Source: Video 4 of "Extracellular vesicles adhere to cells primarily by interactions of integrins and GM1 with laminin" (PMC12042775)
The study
The authors ask how extracellular vesicles shed by tumour cells attach to recipient cells, and which extracellular matrix components and vesicle molecules are involved.

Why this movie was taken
It is one of a set imaging vesicles together with one matrix component on living MRC-5 cells (human fetal lung fibroblasts). Green: single small vesicles from PC3 human prostate cancer cells, carrying CD63-Halo7 labelled with TMR. Magenta: collagen type I, antibody-stained and reconstructed by dSTORM super-resolution. Single merged panel, apical cell surface, oblique illumination. Raw data were taken at 200 frames/s; each collagen image pools 1,002 raw frames (about 5 s) in a window sliding by 6 frames, so rapid collagen changes are smoothed. Vesicle images average 6 frames. Replay is real time, 33 frames/s. Scale bar 2 µm. Arrowheads, if present, were added by the authors.

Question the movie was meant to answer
Where are the vesicles relative to the collagen type I structures, and how do both behave over time?

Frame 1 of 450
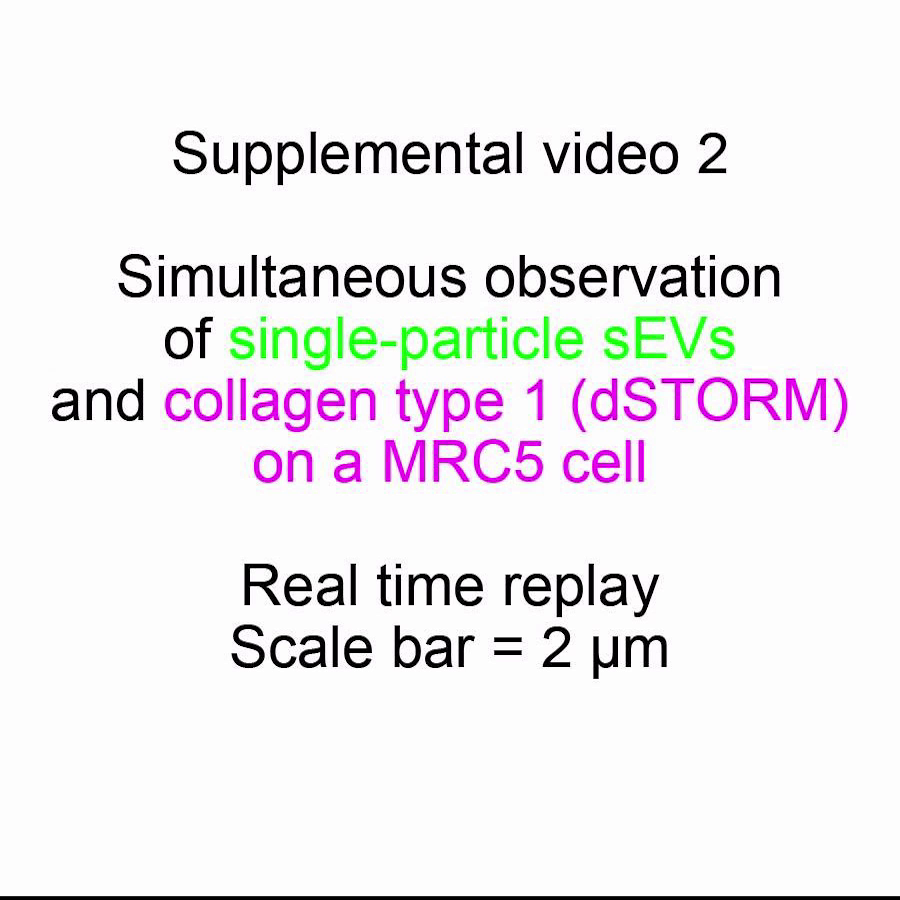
Lung fibroblasts such as MRC-5 build the matrix that tumour vesicles meet when they arrive. They secrete procollagen I, whose trimmed triple helices assemble into fibrils, and from other work this assembly is guided by fibronectin and by integrins such as α2β1 and α11β1 at the cell surface. PC3 prostate cancer cells shed small vesicles, measured in other work at about 70 to 80 nm across [PMC11903687], carrying the tetraspanin CD63, here tagged so that each vesicle can be followed singly. In other systems such vesicles also carry integrins and proteoglycan-binding molecules, so one could dock on matrix, on a receptor in the plasma membrane, or on both.

The experiment asks whether vesicles on the living cell's apical surface sit on collagen I. A vesicle held by a fibril should stay on it, with little motion or moving along with it; one bound only to mobile membrane molecules should wander independently of it. Overlap alone would not prove direct binding, because fibronectin, laminin or other partners may share the same sites. The antibody reports only accessible collagen, pooled over about 5 s, so a fast-moving fibril would look blurred.

The movie shows no cell yet: this opening card only names the two labels, so the starting state of vesicles and collagen remains unknown.

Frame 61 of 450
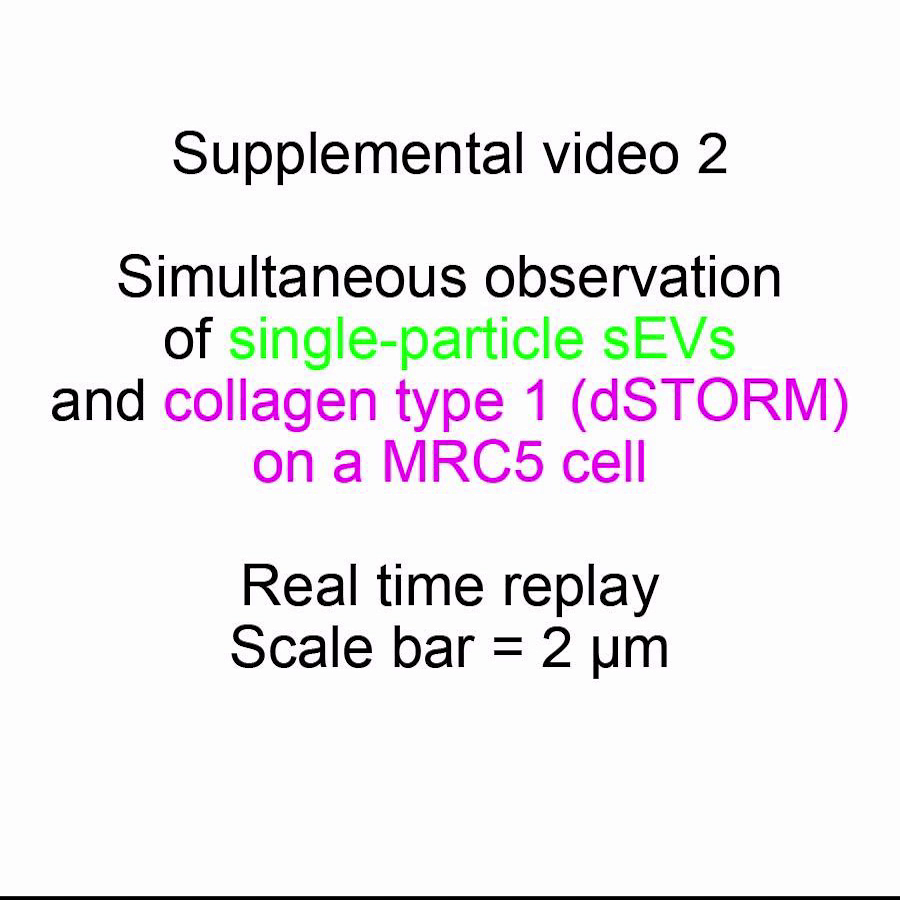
The vesicles and the fibroblast's collagen I are still unseen, because the title card runs through this whole interval; nothing can be said yet about whether they meet, and the unchanged card is no evidence that the cell surface is quiet.

The card does confirm that the replay is in real time, which sets which processes the coming footage could reveal. Over seconds, a vesicle can diffuse with a membrane receptor, pause, or let go, and a loosely anchored fibril can sway. Collagen fibril assembly and remodelling by fibroblasts generally take minutes to hours in other work, so any collagen change seen here would more probably reflect movement of existing material, or sparse, fluctuating antibody localisations, than new fibrils being built.

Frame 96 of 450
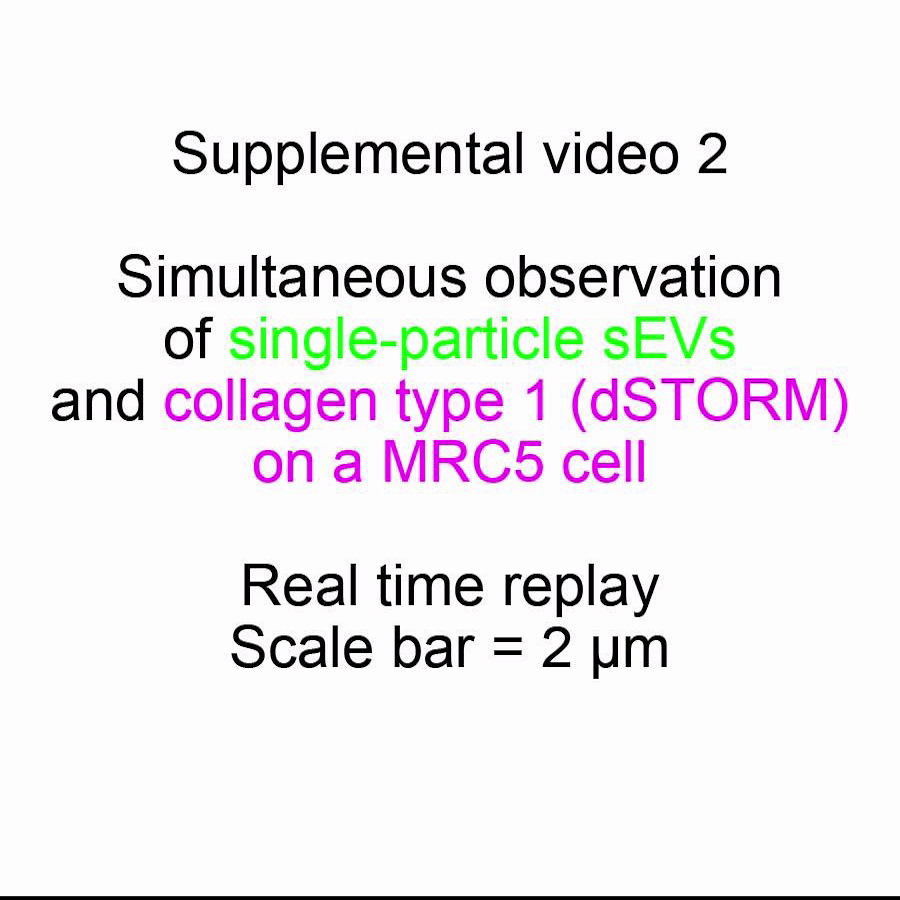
The fibroblast and the tumour vesicles remain out of view, since the title card still fills the frame, so this interval adds no evidence on whether vesicles sit on collagen I or how either one moves. Any binding, release or fibril movement must be judged from the footage that follows.

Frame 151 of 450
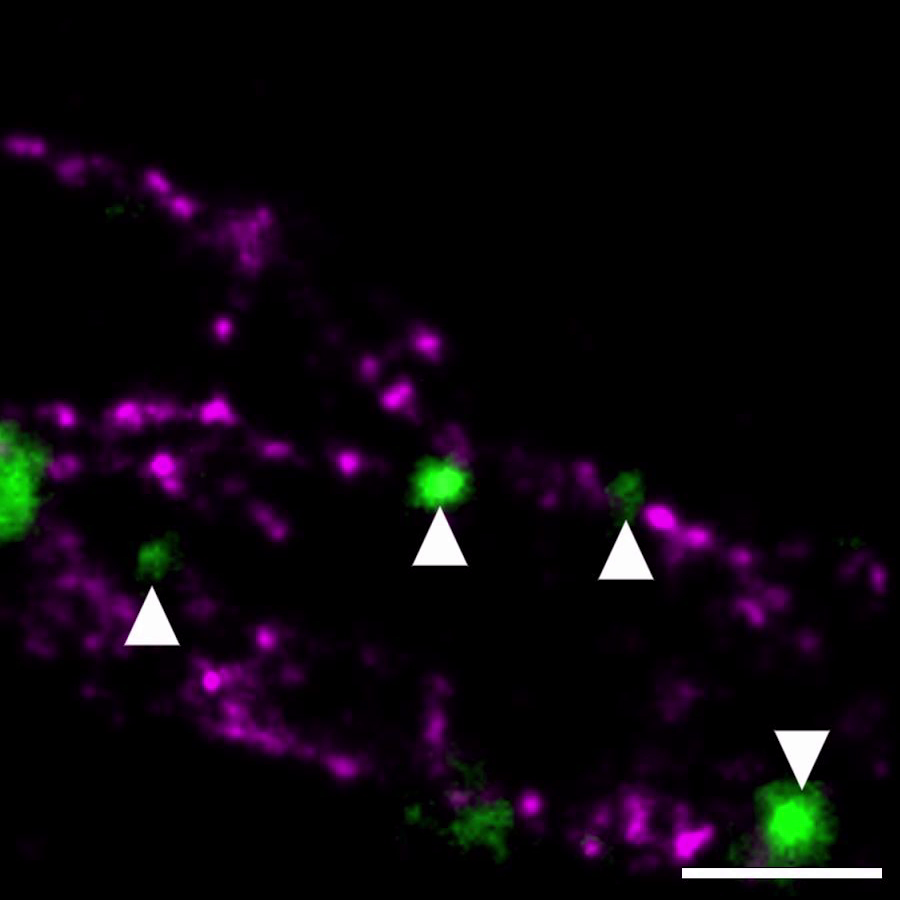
The fibroblast now shows collagen I on its apical surface as broken, beaded strands, some traceable for several micrometres, with PC3 vesicles scattered among them. Beading could mean short collagen assemblies strung along a shared scaffold such as fibronectin, or continuous fibrils with patchy antibody access; this label cannot separate the two.

Of the four vesicles the authors mark, the bright central one touches faint collagen where two strands converge, with its centre about 0.25 µm from clear collagen. A dimmer one sits at a similar distance, in a gap along the strand beyond it. The third, also dim, is between strands, about half a micrometre from clear collagen. The other bright one, past the end of a collagen cluster, is the farthest: about 0.8 µm from the cluster, with only faint collagen nearer. Vesicle spots are blurred by diffraction, so their edges overstate contact.

This pattern does not show vesicles collecting on collagen I. A random point among the strands would lie about 0.3 µm from clear collagen, and these four are no closer as a group. Their arrowheads are white, the mark that the companion laminin and fibronectin movies use for vesicles away from the matrix, so the authors probably scored them as apart from collagen too. They may be held by another matrix component or a membrane receptor, and one moment cannot show whether they are anchored.

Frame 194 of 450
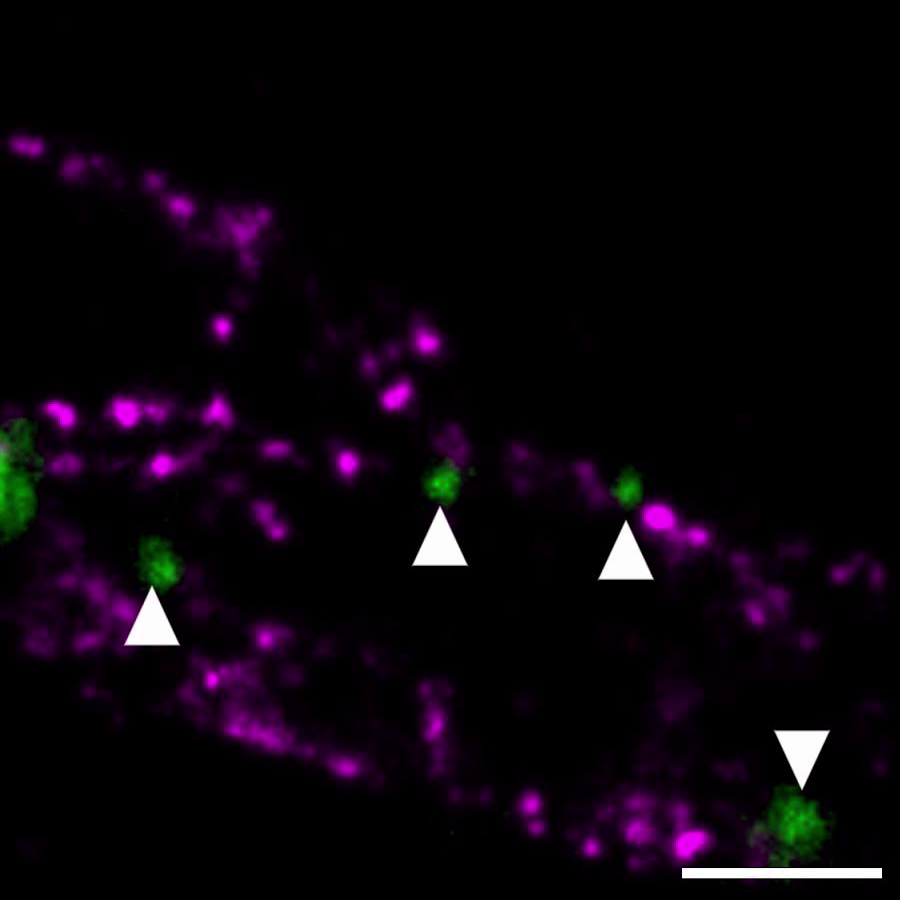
The four marked vesicles stay tethered to the fibroblast surface for the roughly 1.3 s covered here. The central one and the one in the gap along its strand shift by only tens of nanometres, and the one between strands by about 0.1 µm, close to its flicker. A free 100 nm vesicle would typically diffuse several micrometres in this time, and one on a freely mobile receptor probably several hundred nanometres, so something restrains them. Because the vesicle far from clear collagen is held too, the tether need not be collagen I itself.

The central and far-end vesicles dim in place, to a little under half and about a third of their first signal, which fits bleaching of TMR or a small change in height better than release. An unmarked, diffuse CD63 signal beside the lower strand behaves differently: it fades within about 0.2 s, then reappears about 0.9 s in and wanders over some 0.4 µm before fading again. This is probably a loosely held vesicle moving in and out of focus, or successive visitors to one site. Another weak signal flickers repeatedly at one spot beside the upper strand, so vesicles are held in more places than the marked four.

The collagen strands keep their layout, but successive images share most of their 5 s window, so this is only weak evidence that they are still.

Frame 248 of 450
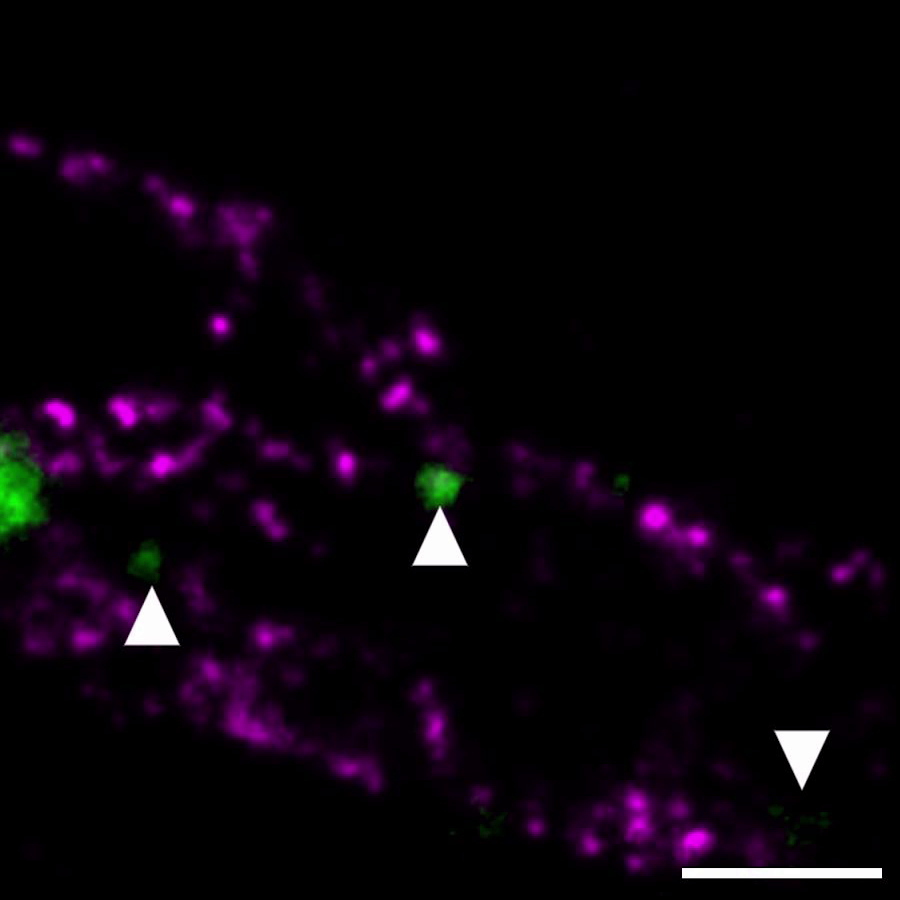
The marked vesicles remain tethered to the fibroblast over this 1.6 s, but their CD63 signals rise and fall in place. The central vesicle recovers from a dip within about 0.3 s, only some 30 nm from where it began, and the one between strands nearly fades, returns, and ends about 0.15 µm away. These fast dips fit blinking of a few dyes, or a vesicle rocking on a flexible tether. The vesicles do not dip together, so a change in lighting is unlikely.

Under this flicker the signals keep falling. The central vesicle averages about 40% of its first level, the far-end one only a few per cent, and the one in the strand gap drops about fivefold within one frame (30 ms) near the end. Loss of dyes one by one would do this, since PC3 vesicles in other work carried only four or five tagged tetraspanins on average [PMC11903687]. None is seen moving away, though release cannot be excluded for the two now almost dark.

The unmarked signal beside the lower strand flares for one frame, within about 0.1 µm of where it was first seen, which favours a loosely held vesicle or a site that vesicles revisit over a single passer-by.

The collagen strands keep their layout with over half their localisations replaced since the first footage, which is better evidence that the scaffold is stable. One patch beyond the gap sharpens into a single spot, probably through changing antibody localisations rather than remodelling.

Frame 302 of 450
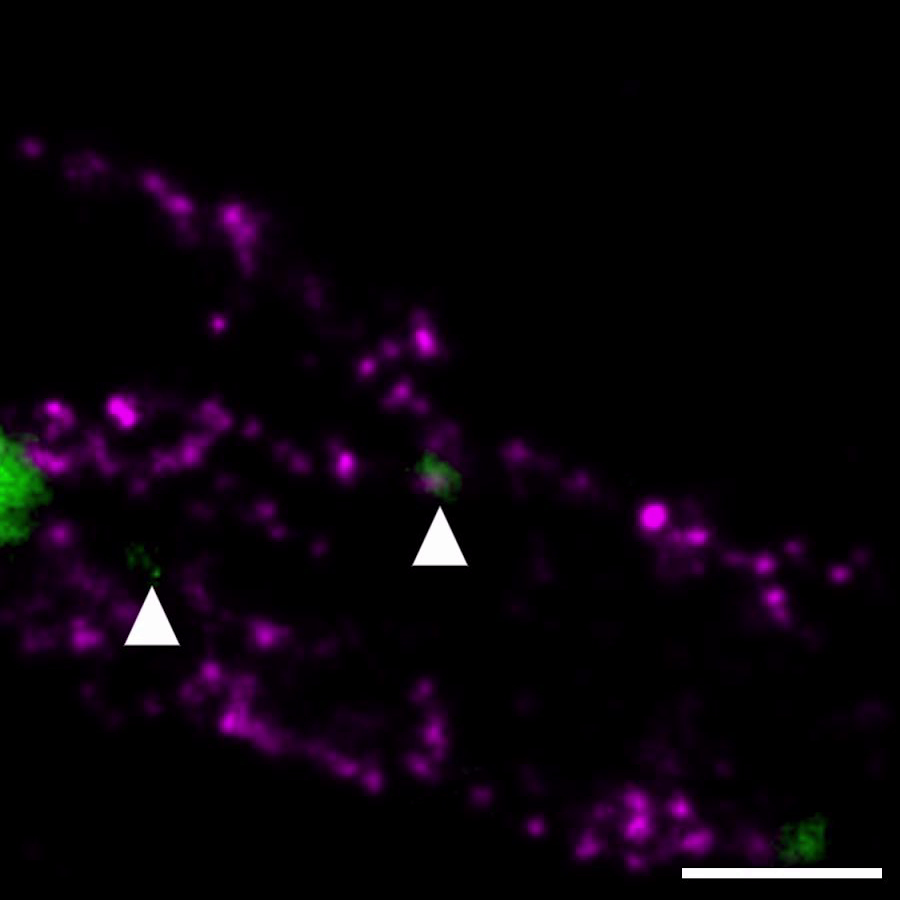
A freely diffusing vesicle crosses the medium beyond the strands and shows what an untethered one looks like. CD63 flashes for two frames beside the upper strand, then for about 0.3 s later in this interval appears as one or two blobs outside the collagen network. In its clearest stretch one blob steps 0.6 to 1.1 µm every 30 ms, a diffusion coefficient of roughly 5 to 6 µm²/s from only four steps, close to that expected for a free vesicle around 100 nm across in water. The marked vesicles step less than a tenth as far, so their confinement is real.

The far-end vesicle's return favours a tethered vesicle that goes dark and recovers over release. Its CD63 signal reappears about 0.5 s in, wavers, and recovers within roughly 0.2 µm of its old site. A second vesicle landing there cannot be excluded, and the authors' marker for it is gone.

The central vesicle dims to about a third for single frames and recovers, keeping its mean position within about 20 nm. A small collagen spot now overlaps it, their centres less than 0.1 µm apart, so this vesicle may touch collagen more closely than it first seemed. The vesicle between strands also fades and returns before nearly disappearing; the one in the strand gap flickers out.

About 90% of the collagen localisations have been replaced since the first footage, yet the strands keep their layout to within some 30 nm, so the scaffold is stable over these seconds.

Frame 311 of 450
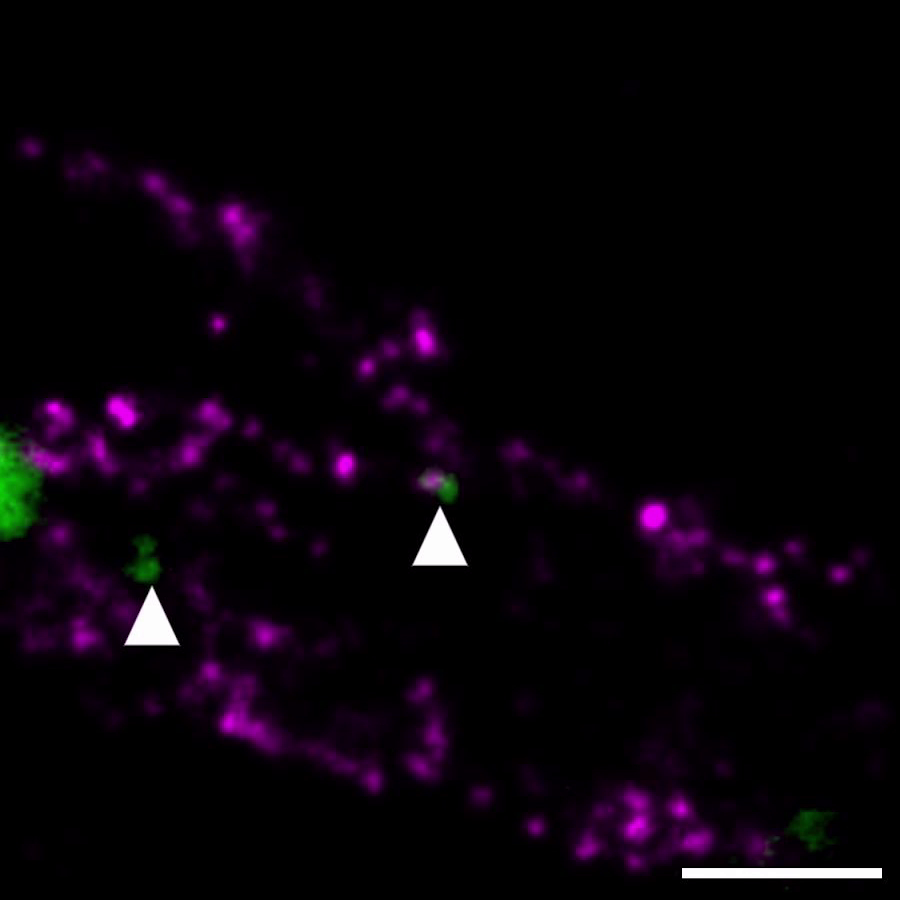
The vesicle between the strands was still there when it nearly disappeared. Its CD63 signal returns within a frame (about 30 ms), flickers, and ends within roughly 0.1 µm of the same place. Repeated returns to one site, about half a micrometre from clear collagen, strengthen the case for a persistent tether that is not visibly collagen I. Rapid blinking of a few TMR dyes, or rocking in height, probably explains the flicker.

The central vesicle also stays put, with the small collagen spot overlapping one side of its signal rather than its middle; this supports close proximity, not proven binding. The far-end vesicle wavers beside its collagen cluster without leaving.

A much brighter CD63 body at the field edge, abutting collagen, stays bright while these dim vesicles flicker. It could be several clustered vesicles or a single heavily labelled one, and its steadiness argues against fluctuating illumination.

Only 0.27 s has passed, so the unchanged collagen adds almost nothing.

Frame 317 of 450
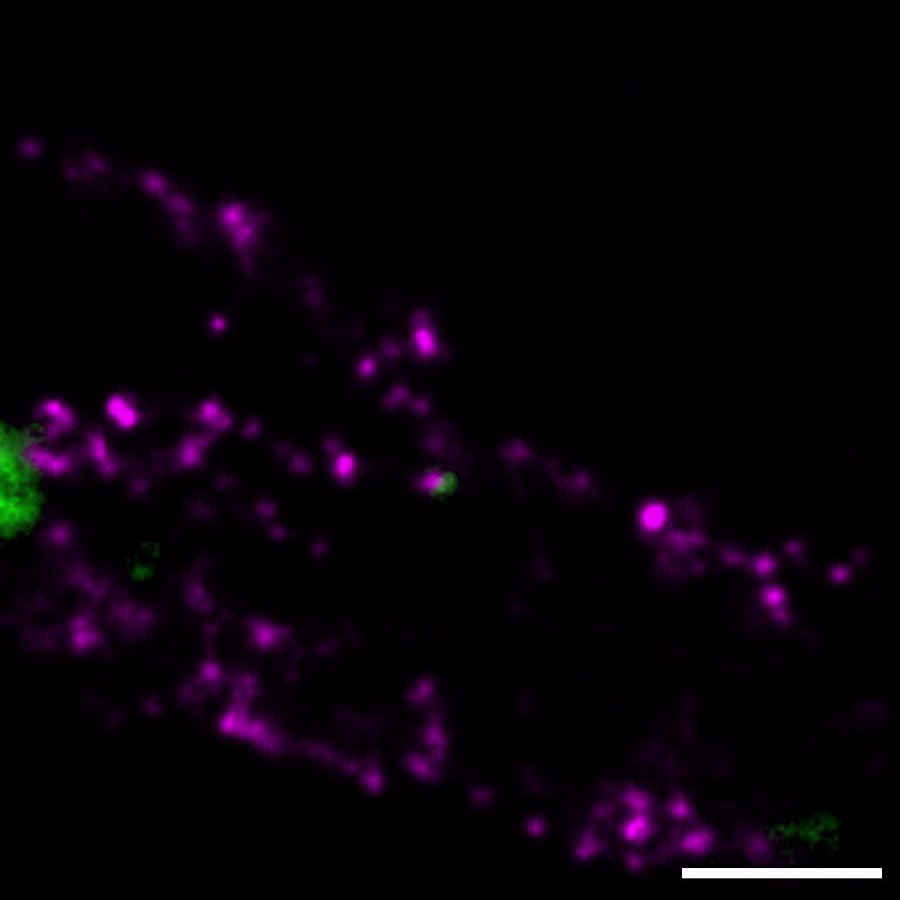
The vesicles still appear held at the fibroblast surface over this 0.18 s. The one between the strands fades, is undetectable for one frame (about 30 ms), then returns weakly within about 0.15 µm, repeating its earlier dark spells. The central vesicle also remains within tens of nanometres, with the collagen spot on its flank, their centres roughly 0.1 µm apart. That offset is close to what a vesicle and an antibody-labelled fibril lying side by side could give, so it fits docking beside collagen but does not exclude a shared partner.

The authors' markers end for both vesicles although CD63 signal persists at each site. The loss of a marker, which I also noted for the far-end vesicle, is therefore not evidence of release; it may mean only that the signal became too weak to track.

The far-end vesicle brightens, then looks faint and stretched toward its collagen cluster in a single frame, too brief to call movement. The collagen window has barely advanced.

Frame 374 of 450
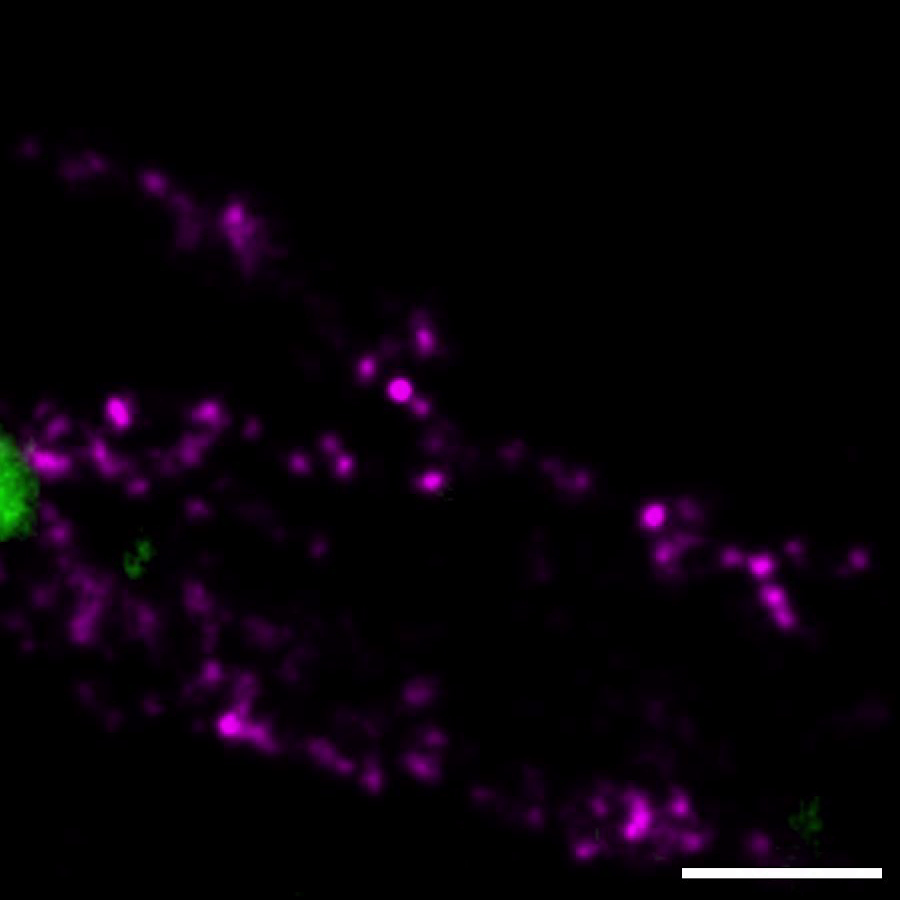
The central vesicle loses nearly all its CD63 signal within one frame (about 30 ms) at the start of this 1.7 s, then only flickers beside the same collagen spot, at less than about 5% of its first level. Such a step, after a long decline in place, fits loss of its last steadily emitting dyes better than a vesicle drifting off. Flickers returning to the same flank suggest it is still there, but they cannot exclude release of most of the label with it.

The vesicle between the strands behaves as firmly tethered: its CD63 signal changes shape and strength, with dark spells of a frame, but stays within roughly 0.15 µm of one site, still apart from the densest collagen. Because its collagen-poor surroundings persist as localisations turn over, a tether other than collagen I becomes more plausible, although unlabelled collagen remains possible. The far-end vesicle also wavers without leaving, though its mean position now lies about 0.2 µm farther from its collagen cluster than at first; slow creep, or flicker of a weak signal, could explain this.

The collagen image now shares no raw data with the first footage, yet the strands keep their layout, so this is the strongest evidence so far of a scaffold stable over seconds. Above the convergence, a faint patch becomes an intense round spot while an isolated spot elsewhere fades. Repeated blinking of a few antibody dyes explains this more readily than fibril assembly and loss.

